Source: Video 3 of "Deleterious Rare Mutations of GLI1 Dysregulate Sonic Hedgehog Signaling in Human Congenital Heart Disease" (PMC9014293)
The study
The authors sequence GLI1-3, which encode transcription factors of the Sonic hedgehog pathway, in children with heart defects and controls. They test selected GLI1 variants in cultured cells and by overexpression in zebrafish embryos.

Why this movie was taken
It is one of five movies recording heart blood flow and beat rate in zebrafish overexpressing wild-type human GLI1. Plasmid (2-3 nl at 40 ng/µl) was injected at the 1-2 cell stage; imaging was 72 h after injection. The red signal is most likely mCherry in heart muscle of the Cmlc2-mCherry strain, filmed on an Olympus IX83 fluorescence inverted microscope; the caption does not state strain or microscope. Single panel. The printed scale bar reads 100 pixels, with no physical size. No clock is printed in the frames shown; frame interval and duration are not stated.

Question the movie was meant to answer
What do the shape and beating of the heart look like in an embryo overexpressing wild-type human GLI1?

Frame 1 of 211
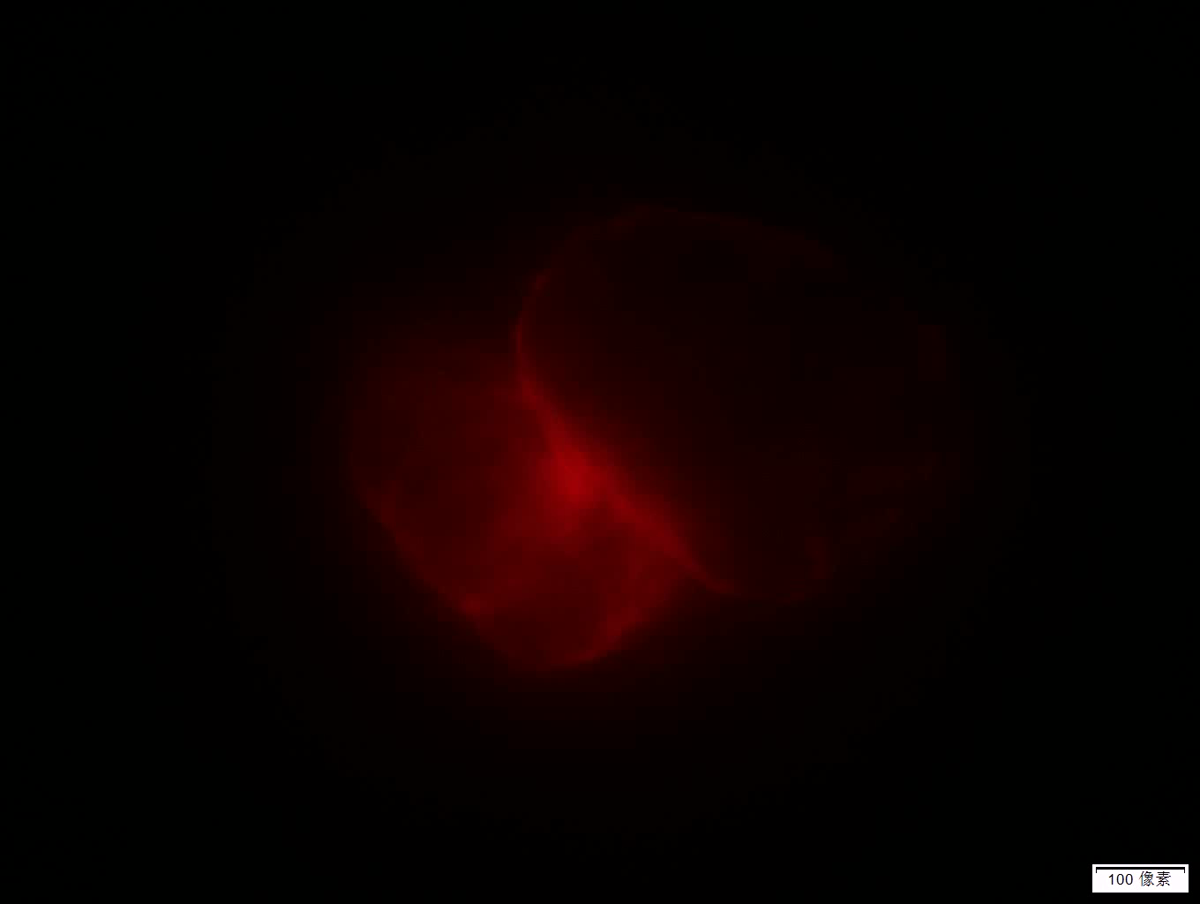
The zebrafish heart at three days is a two-chambered pump: blood enters the thin-walled atrium, crosses the atrioventricular canal into the thicker ventricle and leaves through the outflow tract. Pacemaker cells at the venous inflow set the rhythm, and a conduction delay at the canal, present by 48 hours (PMC2430899), lets the atrium empty first.

The experiment adds human GLI1, an activator of Hedgehog targets. In zebrafish, Hedgehog signalling maximises the number of mesodermal cells that become cardiac and limits the pacemaker-containing inflow muscle (PMC12863301), so excess GLI1 could alter heart size or rhythm. Injected plasmid is usually inherited mosaically.

Here the probable cmlc2-mCherry marks both chambers. The bright, partly streaked domain is most likely the ventricle. The large, dim body with a thin mCherry rim and patchy far wall is most likely a ballooned atrium: its wall carries the muscle reporter, and it covers only about twice the ventricle's area, whereas yolk would dwarf the heart. The normal embryo of this series also has a dim atrium joined to a bright ventricle, of similar size. The brightest spot, where the two meet, is probably the atrioventricular junction. One frame cannot give the contraction phase.

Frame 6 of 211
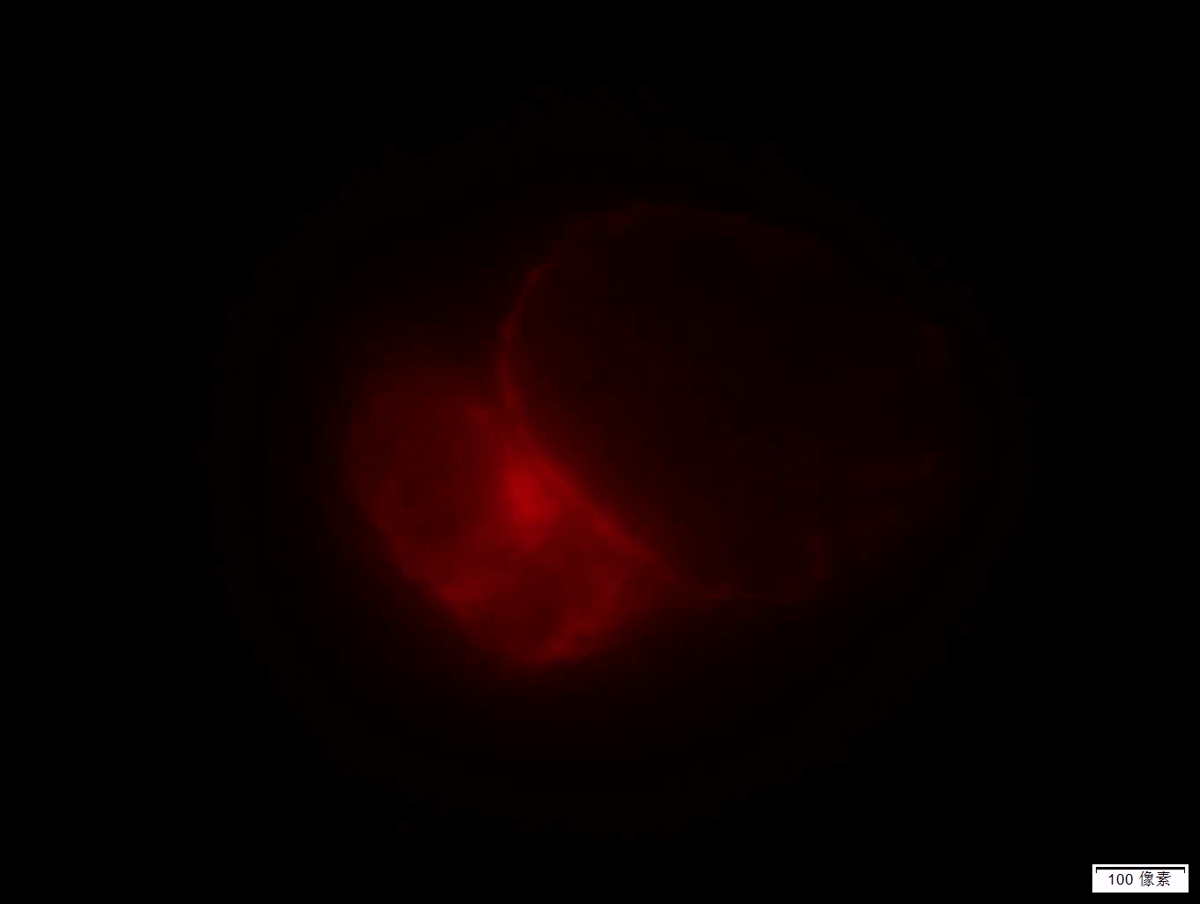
The ventricle ejects while the atrium refills. Over five frames the bright atrioventricular junction is drawn away from the atrium into the shrinking ventricle, and the ventricular wall becomes brighter and more streaked, as expected when cardiomyocytes shorten and the same reporter packs into less area. Focus alone would not explain so large a shift of the junction.

The atrium does the opposite. Its outline grows by roughly a tenth, its wall bulges into the space the ventricle gives up, and its signal fades slightly as thin muscle is stretched. The atrium's far end hardly moves, so the embryo is not drifting. One chamber growing as the other shrinks is what a ventricle in systole beside a filling atrium should show, although blood itself is not visible and some of it could be leaking back across the canal.

A furrow from the junction to a notch on the outer edge divides the ventricle into a paler and a streaked lobe. Both brighten together, so they are probably parts of one chamber rather than atrium and ventricle.

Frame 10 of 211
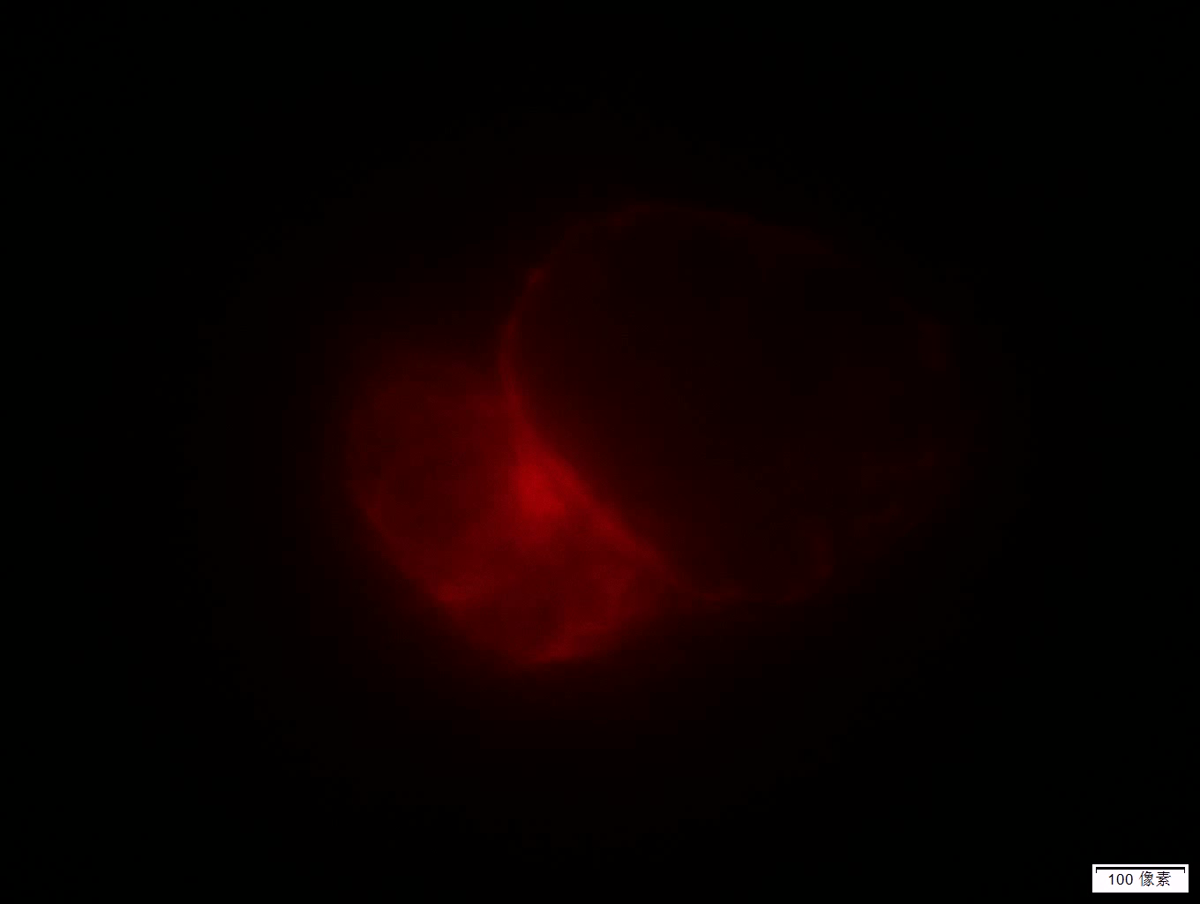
The ventricle has passed its smallest state and begins to recoil. The atrioventricular junction reverses and eases back toward the atrium by about a fifth of the distance it had travelled, while the ventricle's outer edge shifts slightly outward and both lobes dim a little. Underneath, cardiomyocytes are probably clearing calcium and releasing actin-myosin tension, so that elastic recoil and some incoming blood stretch the wall; the movie reports neither calcium nor flow.

The atrium finishes refilling. Its outline levels off and its dimming slows, as thin muscle would do when it comes into balance with venous pressure.

Both ventricular lobes soften together, which again suits a single chamber. The recoil is small compared with the ejection before it, so the ventricle starts its rest still mostly emptied, and most of its filling must come later.

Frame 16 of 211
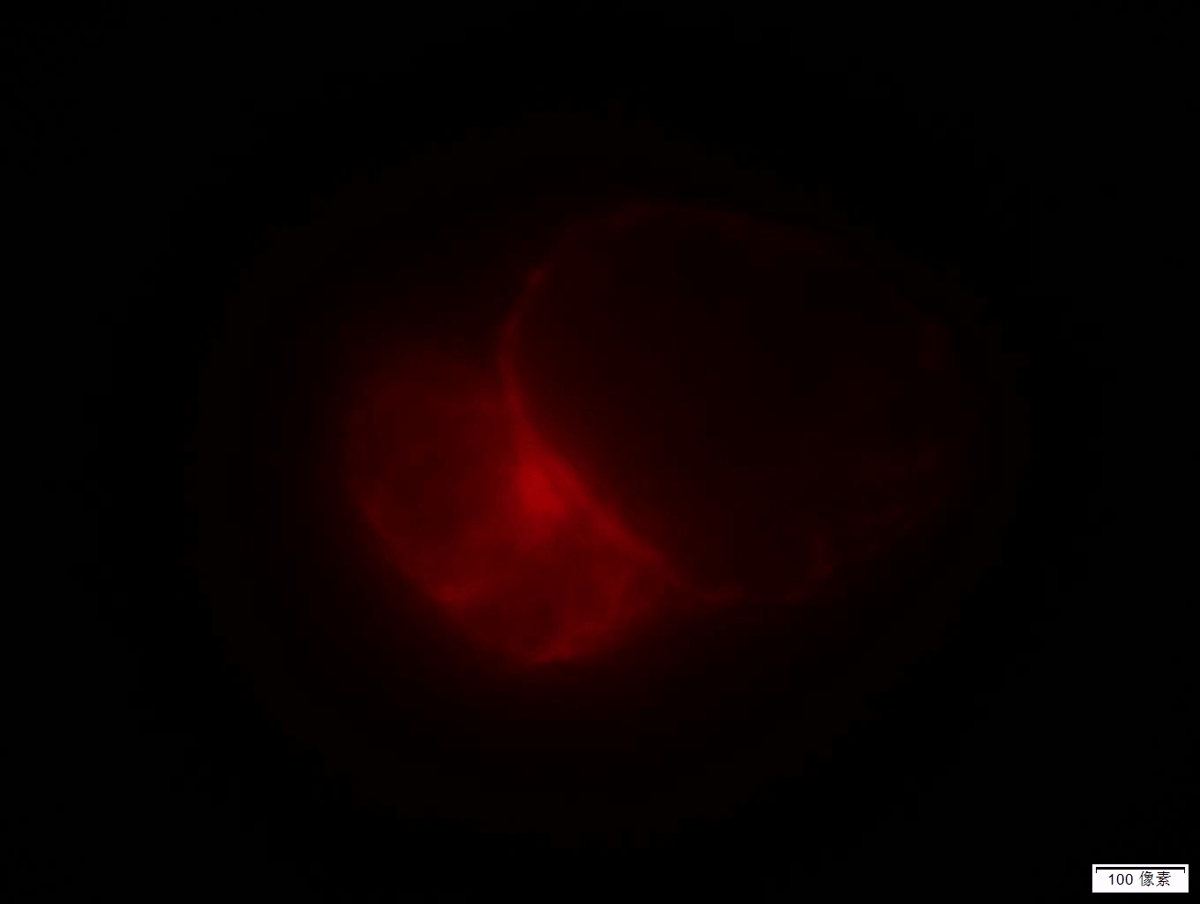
The heart rests in diastole. The atrium holds its full outline, the ventricle stays small, and the atrioventricular junction barely moves across these six frames. Pressures between the veins, atrium and ventricle have probably nearly evened out, so little blood moves passively across the canal. Cardiomyocyte calcium is probably low while the inflow pacemaker cells drift toward their next firing, though this movie reports neither.

The streaks and the junction look slightly crisper, but nothing is displaced and brightness is steady, so this is image quality rather than muscle shortening.

A ventricle that remains mostly empty through this pause must depend heavily on the next atrial contraction for its filling. That contraction has not yet appeared.

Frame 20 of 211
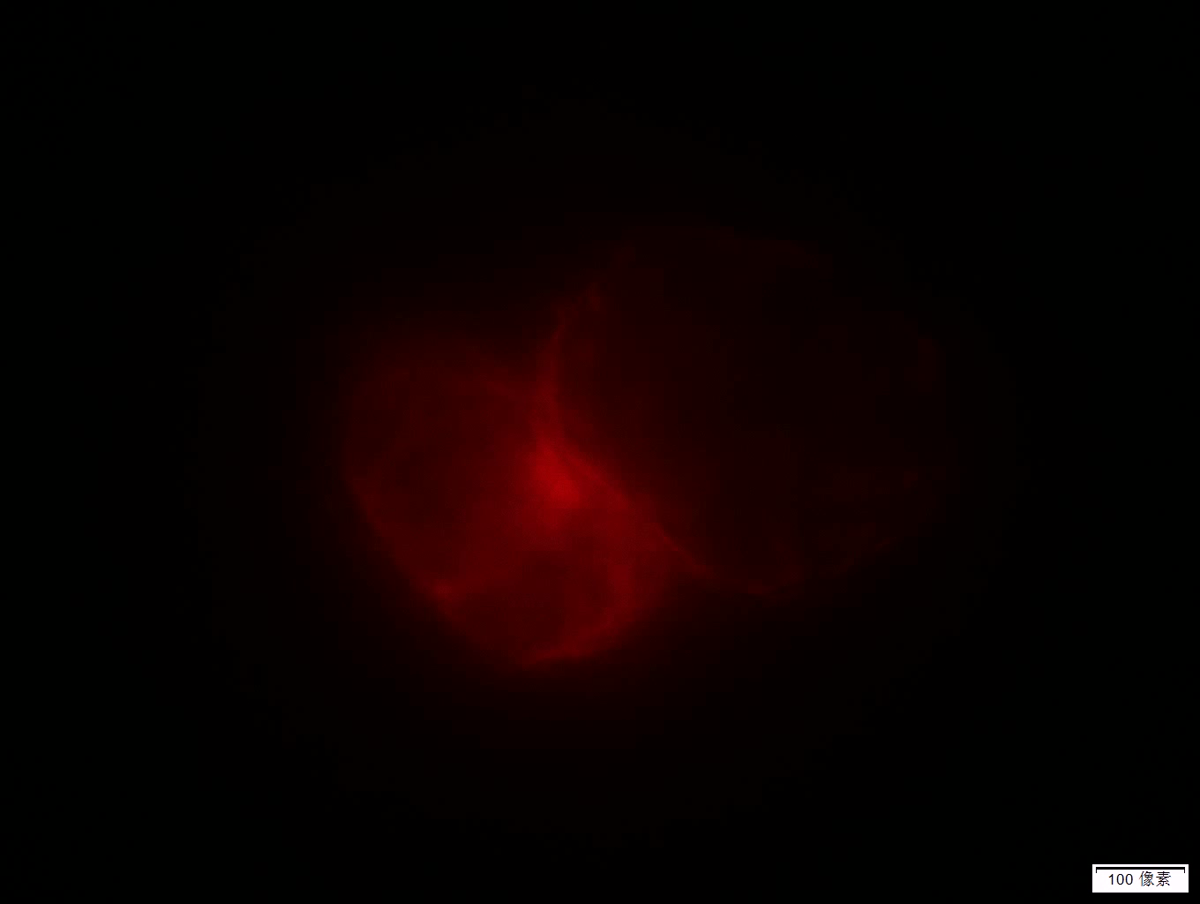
The atrium contracts and starts the next beat. The heart is almost motionless until the last step. Then the atrial wall pulls inward on several sides at once: its top and bottom draw in, the wall facing the ventricle retreats, and its outline shrinks by about 16 percent. The atrial signal brightens by about a fifth, as expected when thin mCherry muscle shortens and packs together.

The ventricle receives what the atrium gives up. The junction moves toward the atrium and the lumen of the streaked lobe darkens inside a smoother, more stretched wall, while the outer edge moves little. The atrium's retreat also uncovers the paler lobe, so its curved wall becomes clearer.

The impulse has therefore probably reached the atrium and not yet the ventricle, the normal order set by delay at the canal. The image is held for frames 20-22 in this file, so the contraction may take up to three frames and is less abrupt than it looks.

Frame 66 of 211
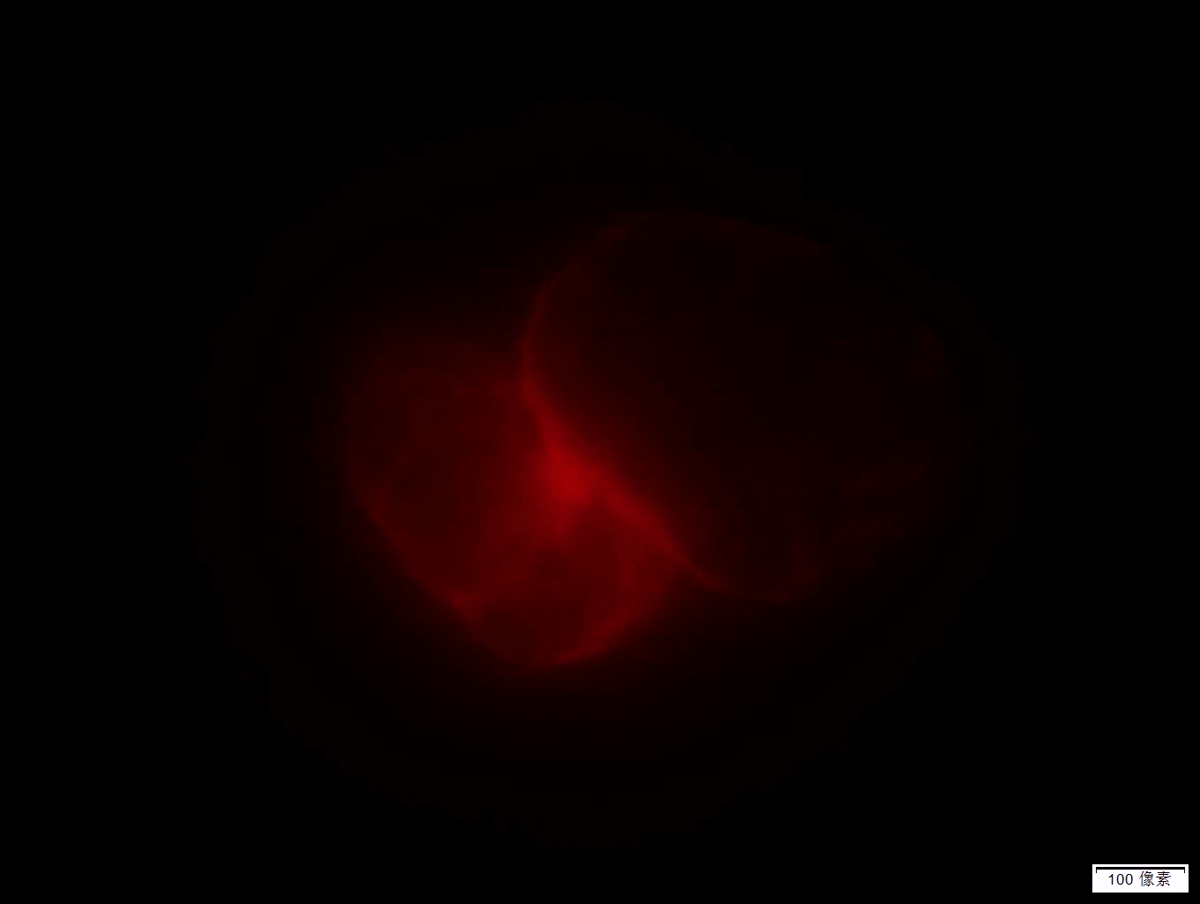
The heart beats repeatedly in the normal order, atrium first. Atrial contractions begin at about frames 20-21, 43 and 64, giving cycles of about 22 and 21 frames. Each time the atrial outline shrinks by roughly 15 to 20 percent and its thin wall brightens, the ventricle then rounds out, and within a few frames the ventricle draws in again.

At frame 66 the ventricle is at its fullest: the lumen is broad, the wall smooth, and the atrioventricular junction pushed furthest toward the atrium. The atrium has already begun to relax, having regained about half of the area it lost at 64. Pacemaker firing probably triggers this atrial wave, with slow conduction at the canal holding the ventricle back for about three frames.

Between beats the atrium returns to the same full outline and the ventricle to the same small state, with no progressive swelling or collapse. The ventricle spends most of each cycle nearly empty, so atrial contraction supplies most of its filling. The unknown frame interval prevents a heart rate.

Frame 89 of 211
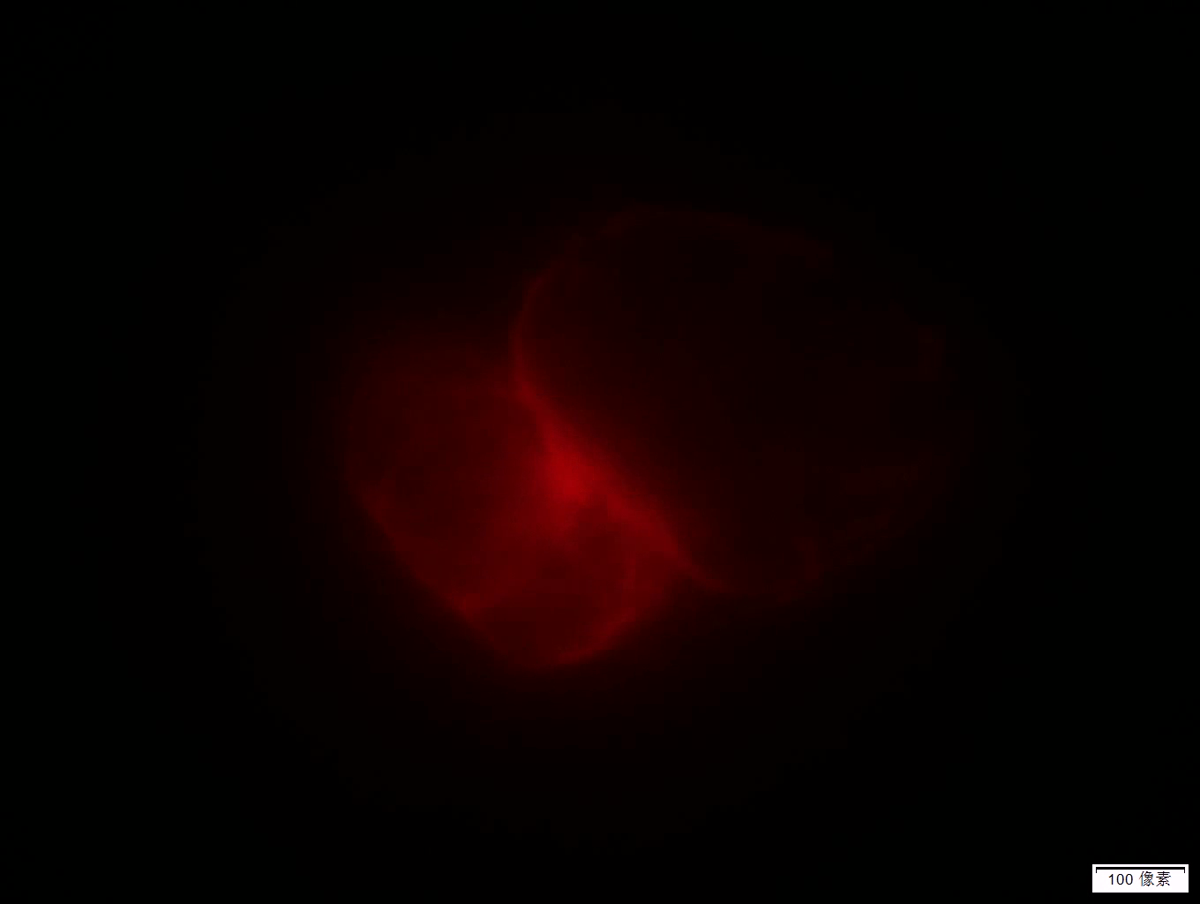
The heart completes another cycle and reaches the same full-ventricle state at frame 89. The ventricle ejects from about 67 to 70: the junction swings away from the atrium, the lumen narrows and the wall becomes streaked. Over the same frames the atrium regains its full outline, so it refills while the ventricle is in systole.

The ventricle then recoils slightly until about 78 and stays small to 85. The atrium contracts across 86 and 87, losing roughly a sixth of its area as its wall brightens, and the ventricle has rounded out by 89. Atrial onset therefore comes 22 to 23 frames after the last one.

The paler and streaked lobes fill together and empty together, which supports reading them as one ventricle. Atrium and ventricle clearly alternate, and every atrial contraction so far has been followed by a ventricular one. Conduction across the canal is therefore intact, although its delay cannot be put in milliseconds.

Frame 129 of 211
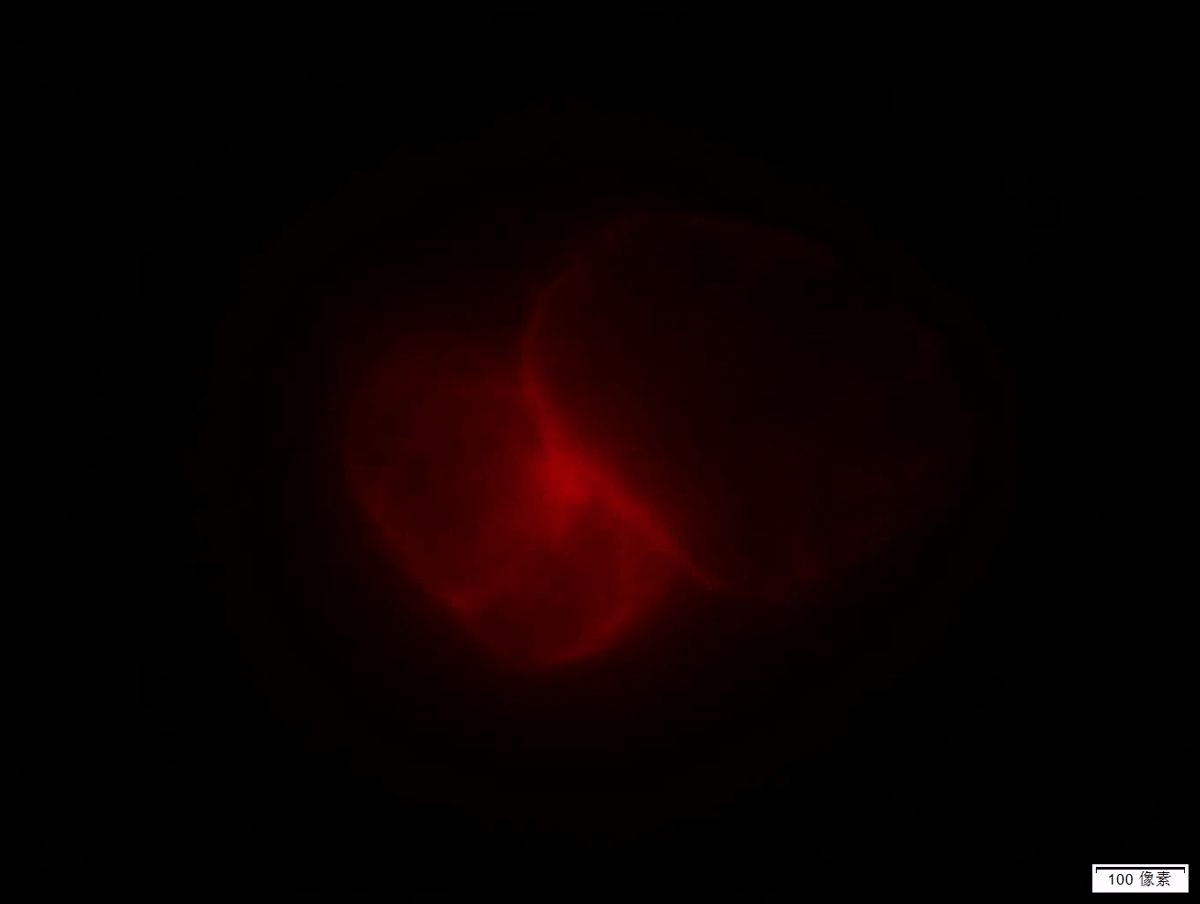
The heart keeps its atrium-then-ventricle sequence through two more beats, and both chambers at frame 129 closely match frame 89. Atrial contractions begin at 108 and 127. With the previous onset near 86-87, the cycles last about 21 to 22 and then 19 frames, so the rhythm continues without a dropped beat but is not perfectly even.

At 108 the atrium draws in on all visible sides, its outline falling by about 16 percent and its signal rising by about a third, before the ventricle is full. The ventricle widens toward the atrium over the next frame or two, then ejects by about 115 to 117 as its lumen shrinks and its wall thickens and streaks. The atrium bulges back into the space. The rest follows until the atrium contracts again at 127 and the ventricle is broad by 129.

Cardiomyocyte shortening in one chamber thus fills the next, and the ventricle's own contraction lags by a few frames, as conduction delay at the canal would produce.

